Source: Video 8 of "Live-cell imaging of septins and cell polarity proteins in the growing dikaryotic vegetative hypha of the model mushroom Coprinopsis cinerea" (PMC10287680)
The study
The authors tag septins, cell polarity proteins, F-actin and nuclear proteins with fluorescent proteins and film them in living dikaryotic vegetative hyphae of this mushroom, to follow where they are during tip growth, clamp cell formation, septation and peg formation.

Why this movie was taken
It is part of the description of the hyphal tip, comparing a septin with F-actin in one hypha (strain Dik#20, no drug treatment; native septin is also present). Three stacked panels show the same field: top, EGFP-CcCdc10 (green, a septin); middle, Lifeact-mCherry (red, a peptide that labels F-actin, driven by the actin promoter); bottom, merge. The hyphal tip is at the right. Filmed on a Zeiss Axio Observer Z1 fluorescence microscope. The printed clock runs from 0000 to 01:00, read here as minutes:seconds (units are not printed). Scale bar 5 µm.

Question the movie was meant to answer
Where are the septin and F-actin relative to each other in the tip region of a growing hypha, and how does each signal behave over time?

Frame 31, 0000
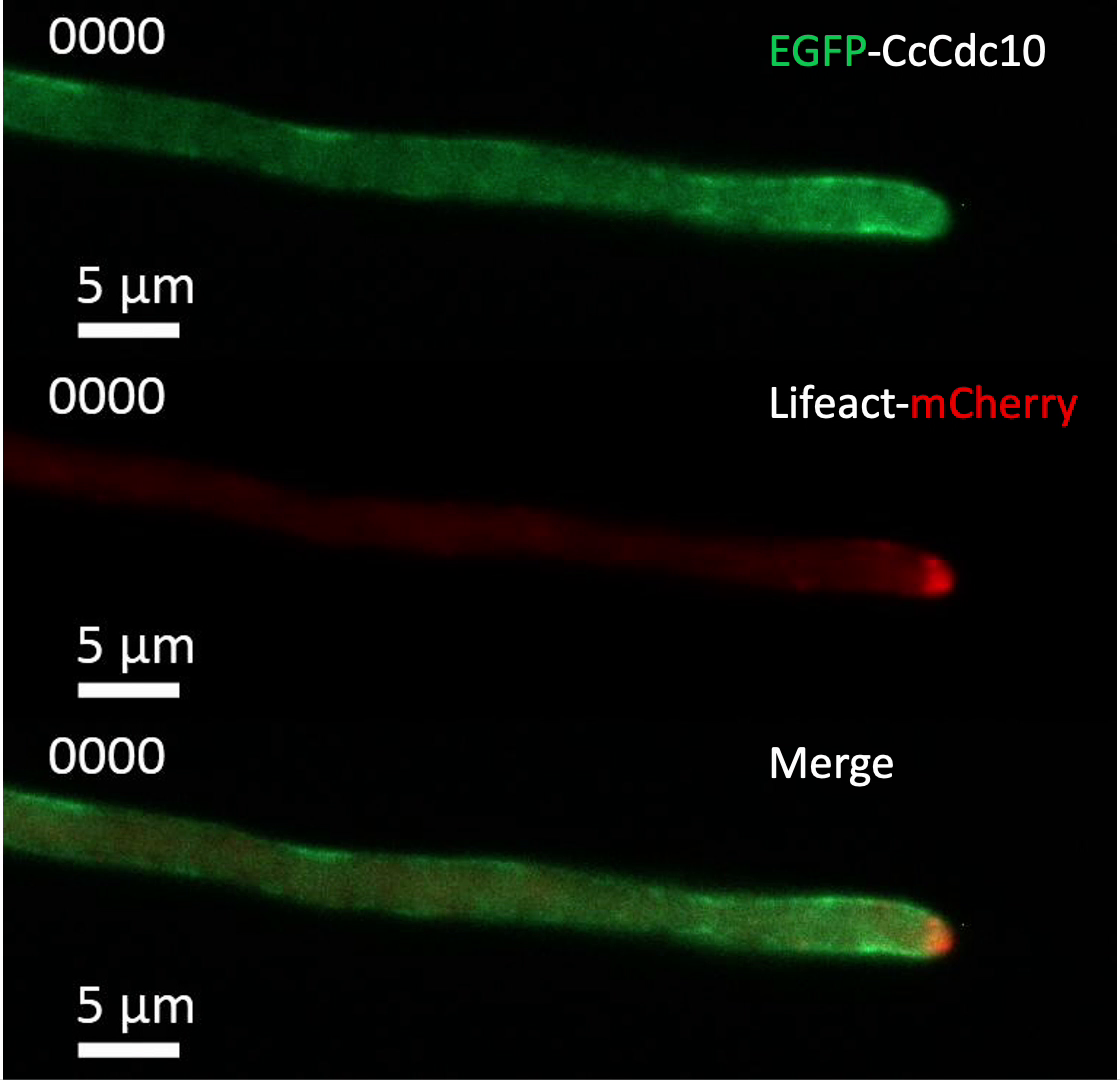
This leading cell of a dikaryotic hypha is built to extend at one end: secretory vesicles travel to the apex, fuse there and supply new membrane and wall-building enzymes. In other filamentous fungi, apical F-actin, with myosin V and formin, handles the last step of vesicle delivery, while cortical actin patches mark endocytosis just behind. Septins are GTP-binding proteins that join into hetero-oligomers and then membrane-associated filaments, which can stiffen the cortex or act as scaffolds and diffusion barriers. Imaging both in one hypha tests whether they share the growth zone or divide it.

At the start they are divided. Lifeact is concentrated in a compact cap filling roughly the last 1.5 µm of the dome, so the hypha is polarized, with F-actin gathered where exocytosis is expected; the faint, even signal behind is probably mostly unbound reporter. EGFP-CcCdc10 instead lines the flanks in short, patchy streaks, strongest just behind the dome and recurring farther back, and it weakens at the extreme apex. These streaks probably represent septin filaments on the plasma membrane, above a cytoplasmic pool of unassembled septin that gives the diffuse signal. One frame cannot show whether the tip is extending; the cap only suggests it.

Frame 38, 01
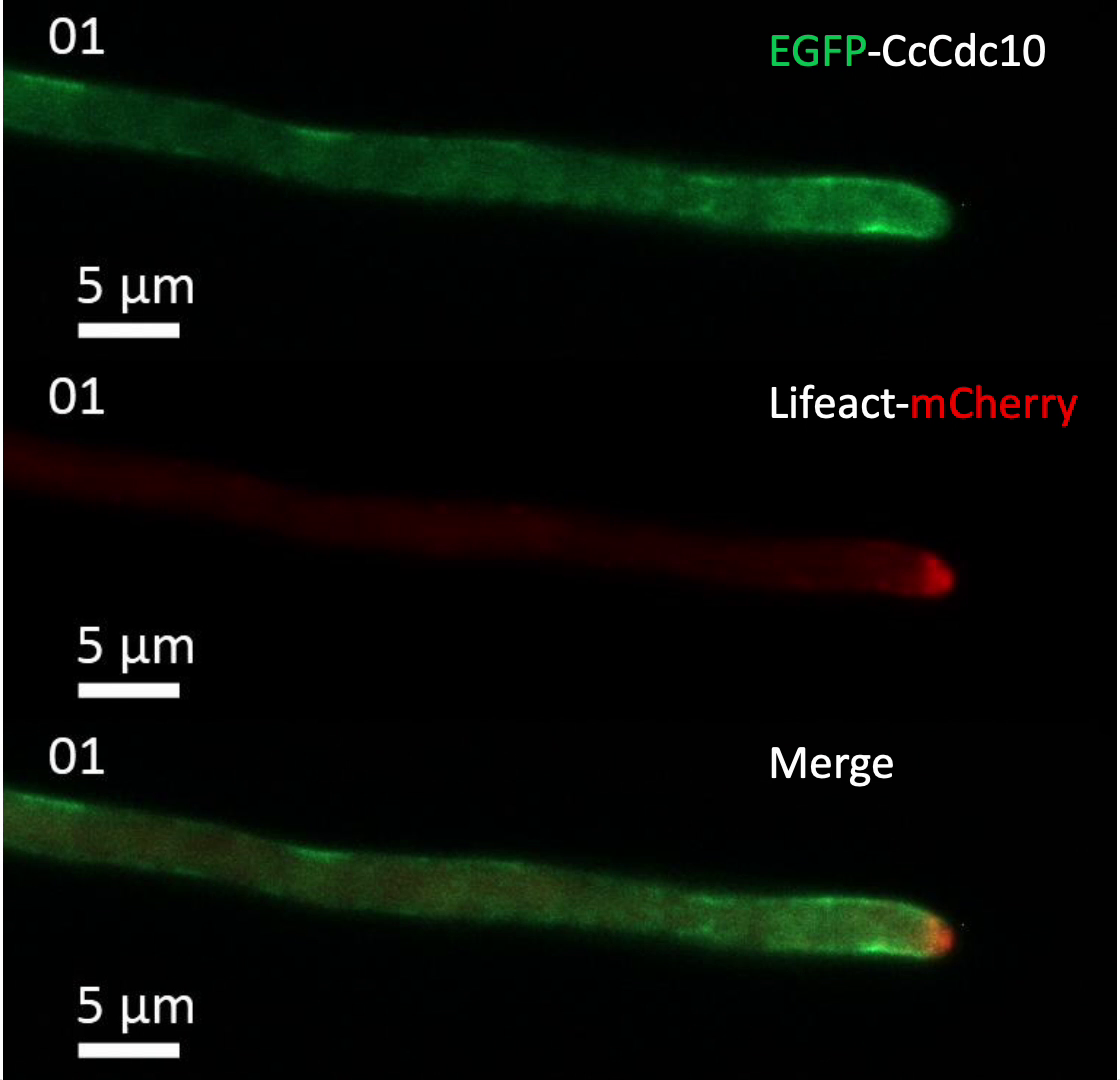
The hypha keeps its two cortical domains in place and does not measurably lengthen. Over one second that is expected: a tip growing at a few µm per minute would gain less than 0.1 µm, so this interval cannot tell growth from arrest.

Lifeact still fills the apical dome, although its distribution within the cap shifts slightly. F-actin there may be turning over, but two time points cannot separate that from noise. EGFP-CcCdc10 streaks hold their positions, notably the one on the flank about 4 µm behind the apex, and stand out more sharply as the diffuse signal around them dims. Persistence at fixed sites fits membrane-anchored septin assemblies better than drifting cytoplasmic clusters. The sharper contrast need not mean new assembly, because the diffuse Lifeact signal in the shaft also fades, pointing to bleaching or a small focus change rather than septin moving from cytoplasm to cortex.

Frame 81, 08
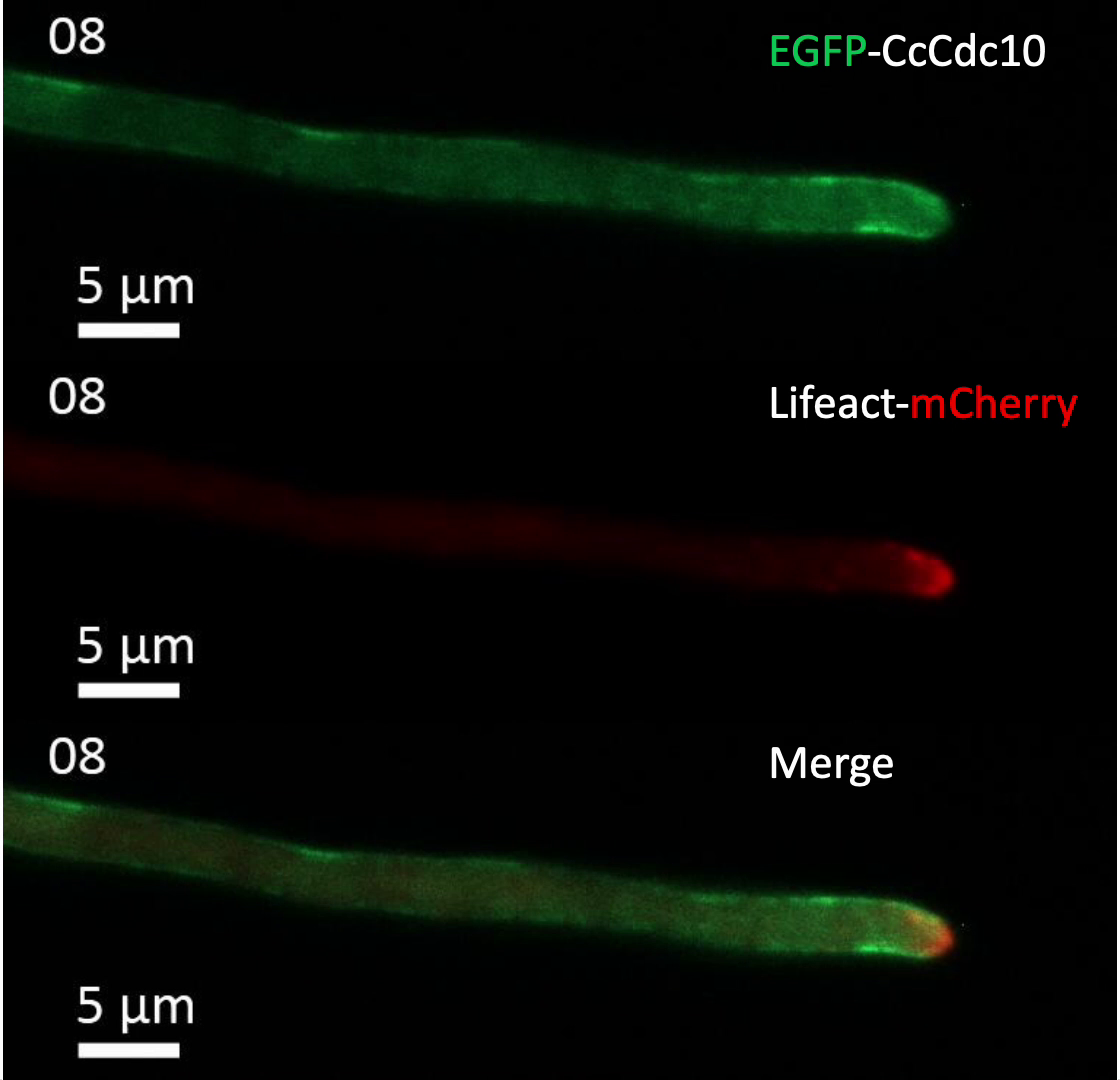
The apical F-actin is rearranging while the septin cortex behind it stays nearly fixed. The compact Lifeact cap spreads backward along the dome, most clearly along one shoulder, until it reaches about 2.5 to 3 µm behind the apex with a brighter rim. This happens progressively over several seconds while Lifeact dims in the shaft, so bleaching cannot explain it, though a slight focus change could contribute. The earlier hint of turnover now looks more solid: probably filaments polymerize at, or flow back along, the apical cortex, but the movie cannot separate these.

EGFP-CcCdc10 keeps its main flank streaks at the same sites, consistent with slow-exchanging, membrane-anchored septin. Because the F-actin has spread, it now approaches the foremost septin streaks, making the border less sharp. The apex has not measurably advanced in these eight seconds, which puts extension below roughly 1 µm per minute, so actin reorganization here does not require rapid growth.

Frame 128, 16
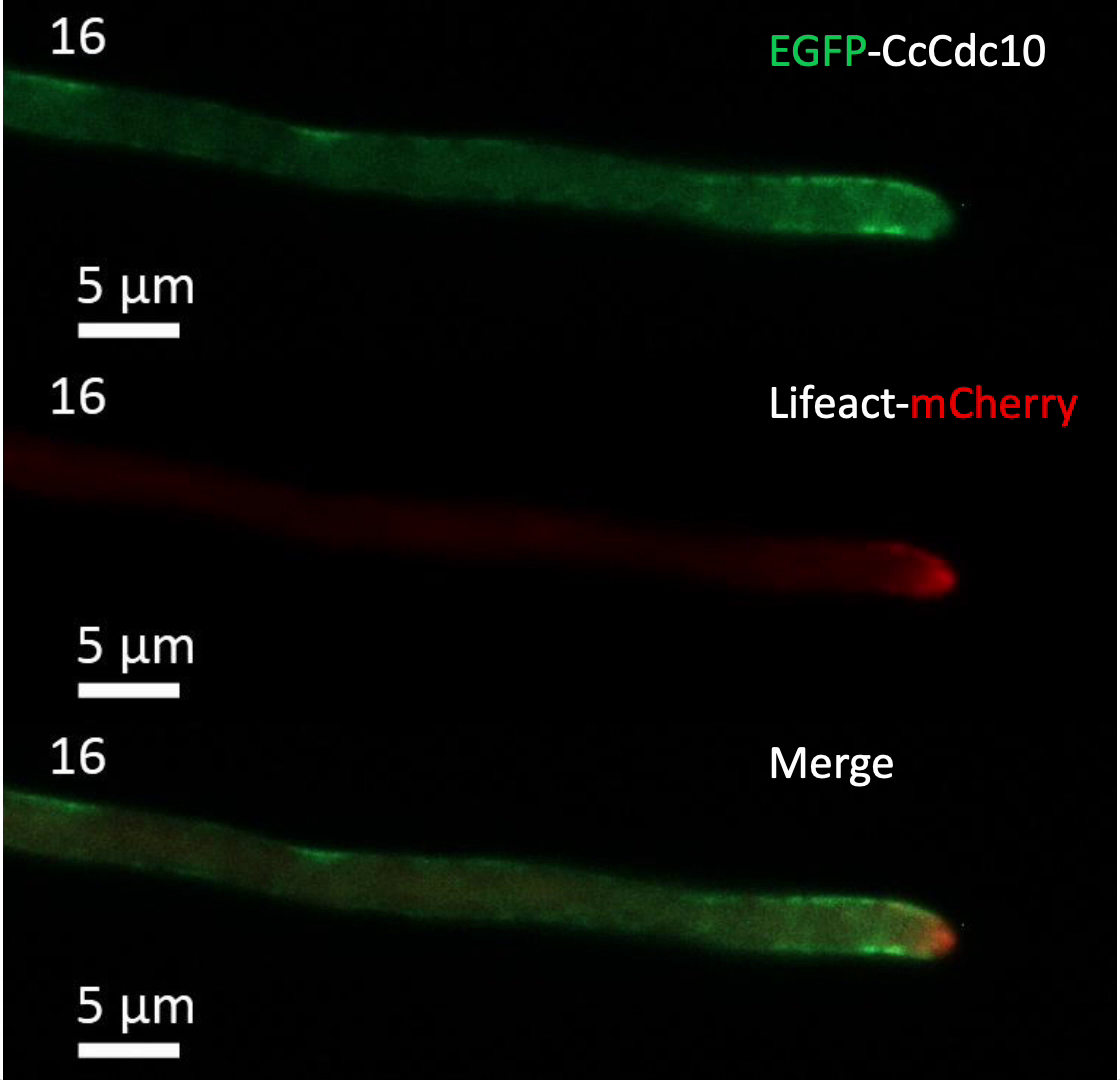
F-actin keeps remodelling at the apex while the septin cortex behind it holds its place. The Lifeact cap changes from a broad, rimmed patch into a smoother gradient, strongest at the very tip and trailing back along one shoulder. The backward spread seen earlier therefore looks like a fluctuation rather than steady expansion. Filaments are probably assembling and disassembling within a growth zone whose position stays fixed, although whole-hypha dimming, probably bleaching, also softens the cap.

EGFP-CcCdc10 streaks remain at the same sites, but the strong one just behind the dome now looks like a row of short segments, and a fainter one stands out a few µm farther back. This could reflect local septin exchange, or a focal shift that changes which cortical filaments are sharp. The extreme apex stays poor in septin, so the two domains still meet at the shoulder. The tip may have advanced by 0.1 to 0.2 µm, too little to establish growth.

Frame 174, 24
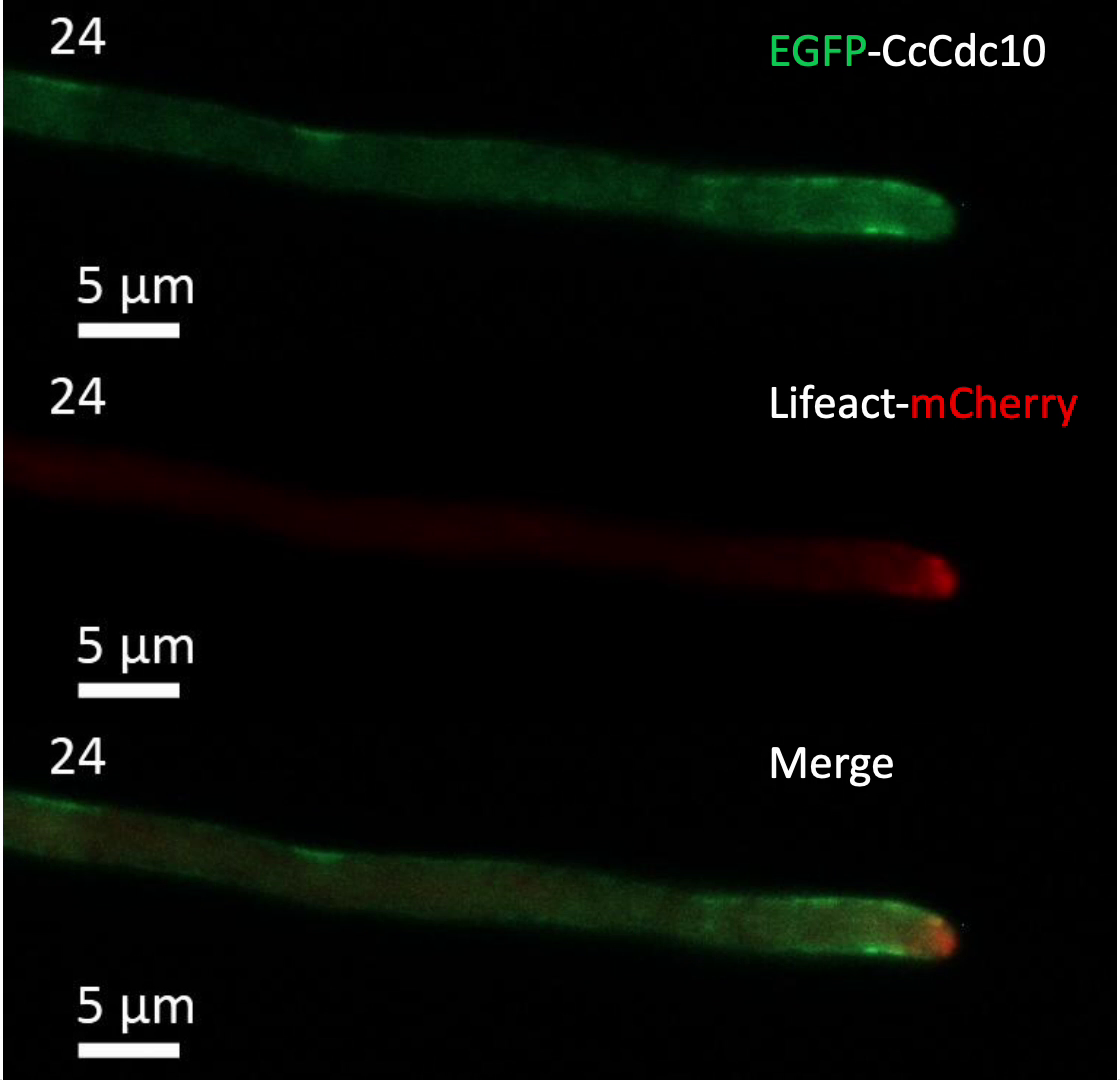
The apical F-actin draws back into a compact cap, which supports the view that its earlier backward spread was a fluctuation. Lifeact along the shoulder weakens in the last few seconds of the interval, leaving the strongest signal in roughly the last 1 to 1.5 µm of the dome, much as at the start. Filaments along the shoulder have probably disassembled while those at the apex are renewed, although bleaching may help hide the weaker shoulder signal.

EGFP-CcCdc10 keeps its flank sites, including the streak far back in the shaft, but the segmented row behind the dome is now dominated by one short, bright piece. Septin filaments may be exchanging locally within a stable anchoring site, or the focus may have shifted. Diffuse septin is brighter over the front 12 to 13 µm than in the shaft, about twofold near the tip against 1.6-fold at the start; this could be a larger septin pool, organelles excluding it farther back, or that part lying better in focus. The apex gains less than 0.1 µm here but now lies roughly 0.15 µm ahead of where it began, while the shaft streaks stay put: a first hint of slow growth.

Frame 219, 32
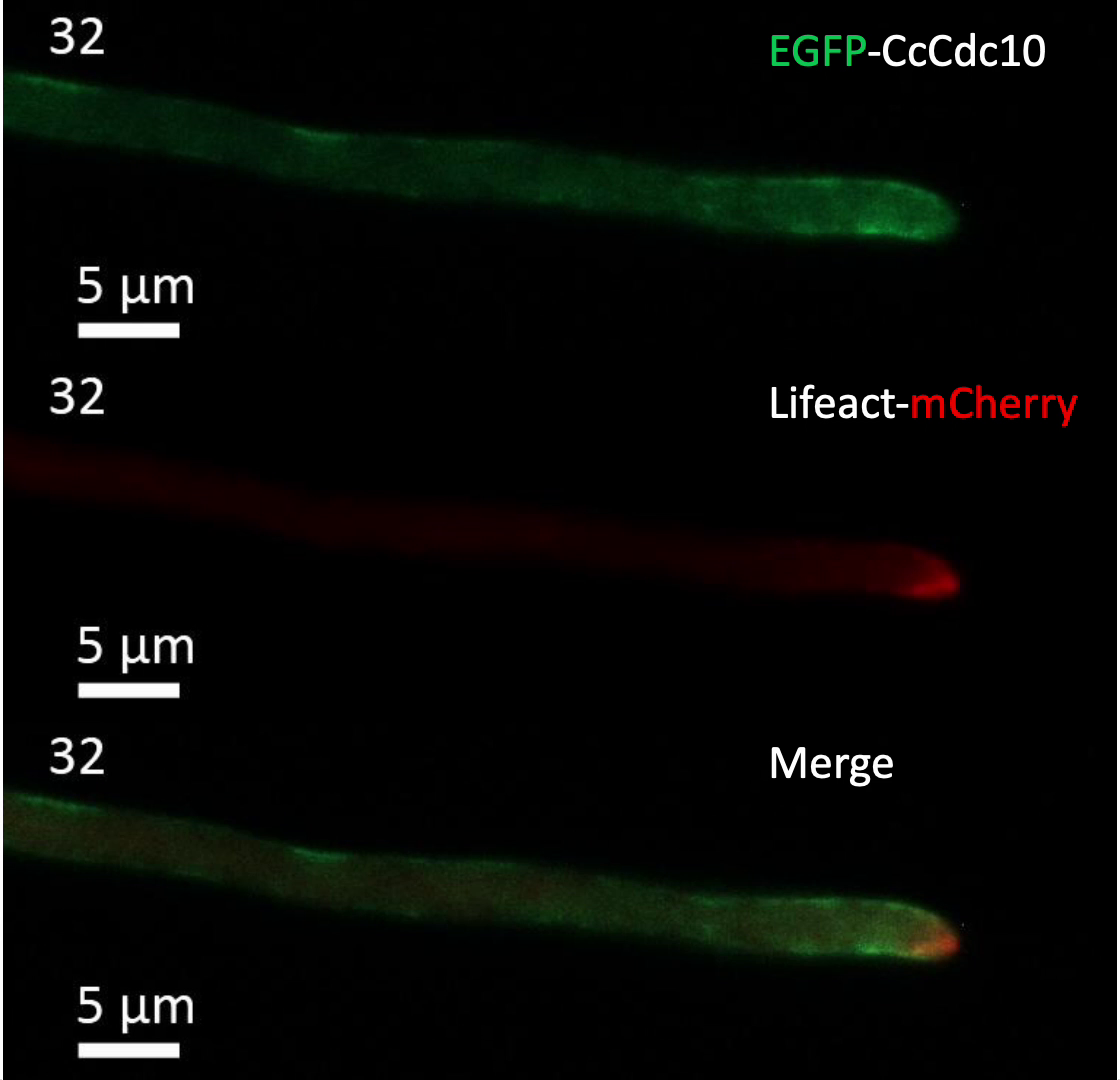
The hypha's apical F-actin becomes lopsided. The Lifeact cap, compact and fairly centred at first, shifts gradually toward the flank carrying the brightest septin piece, ending as a wedge along that side of the dome, from the apex to nearly 3 µm back. The opposite shoulder dims meanwhile, so uniform bleaching cannot explain the asymmetry. Filaments are probably assembling preferentially on one side, though a tilt or focus shift could contribute. An off-centre apical vesicle supply can accompany a change in growth direction in other fungi, although in Candida its position does not reliably predict the new direction (PMC4371639); whether any of this applies here is a guess. The apex lies about 0.1 µm farther forward than at 24 and slightly toward the actin-rich side. Added to the earlier gain this makes nearly 0.3 µm, with the shaft fixed, so the hypha is probably extending slowly.

EGFP-CcCdc10's short bright piece softens into a broader patch at the same site, probably through local filament rearrangement or defocus, while the shaft streaks persist. F-actin now abuts this patch, but the strongest signals still occupy adjoining zones.

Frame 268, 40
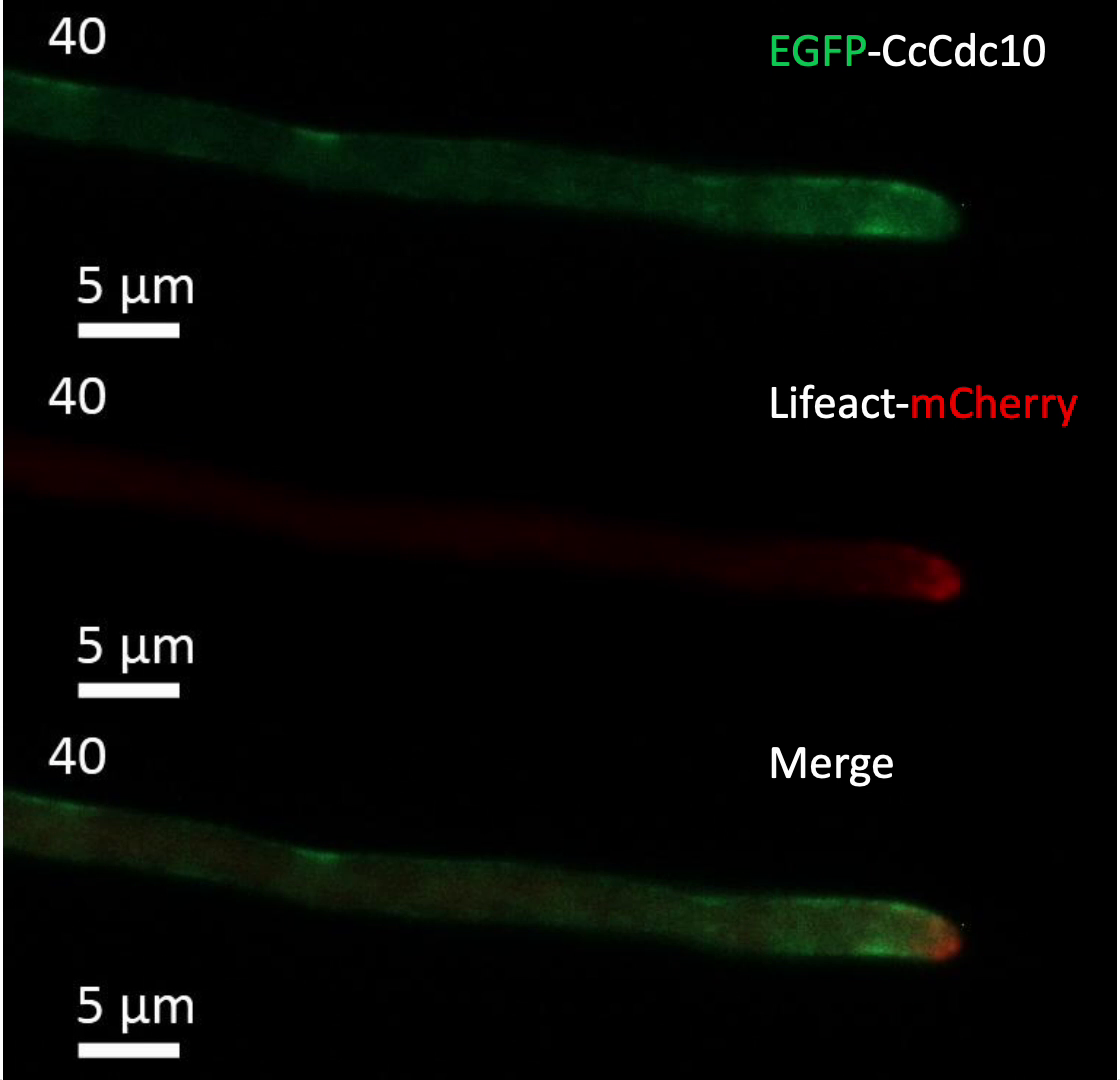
The hypha's apical F-actin loses most of its one-sided bias, so the lopsided cap was a short-lived state rather than a lasting shift. Lifeact's wedge persists at first, then fades by about a third, while the apex and the opposite shoulder nearly hold their level, leaving a rounder, slightly grainy cap in roughly the last 2 µm. The balance therefore returns mainly because filaments along the favoured flank are lost, probably by disassembly, rather than through clear new assembly elsewhere; a focus change could add to this. This weakens the earlier guess that the asymmetry would precede a turn. The shaft signal barely fades over the same seconds, so bleaching alone cannot remove the wedge.

EGFP-CcCdc10 keeps its patch on the flank behind the dome and its main streak far back in the shaft. On the opposite shoulder, a streak 2.5 to 3.5 µm behind the apex becomes the brightest on that flank, holding its signal while diffuse septin dims. Septin may be joining the cortex there just behind the growing dome, or that edge has come into focus. The apex gains about another 0.15 µm, nearly 0.4 µm since the start, too steady a drift with a fixed shaft to be noise: the hypha is growing.

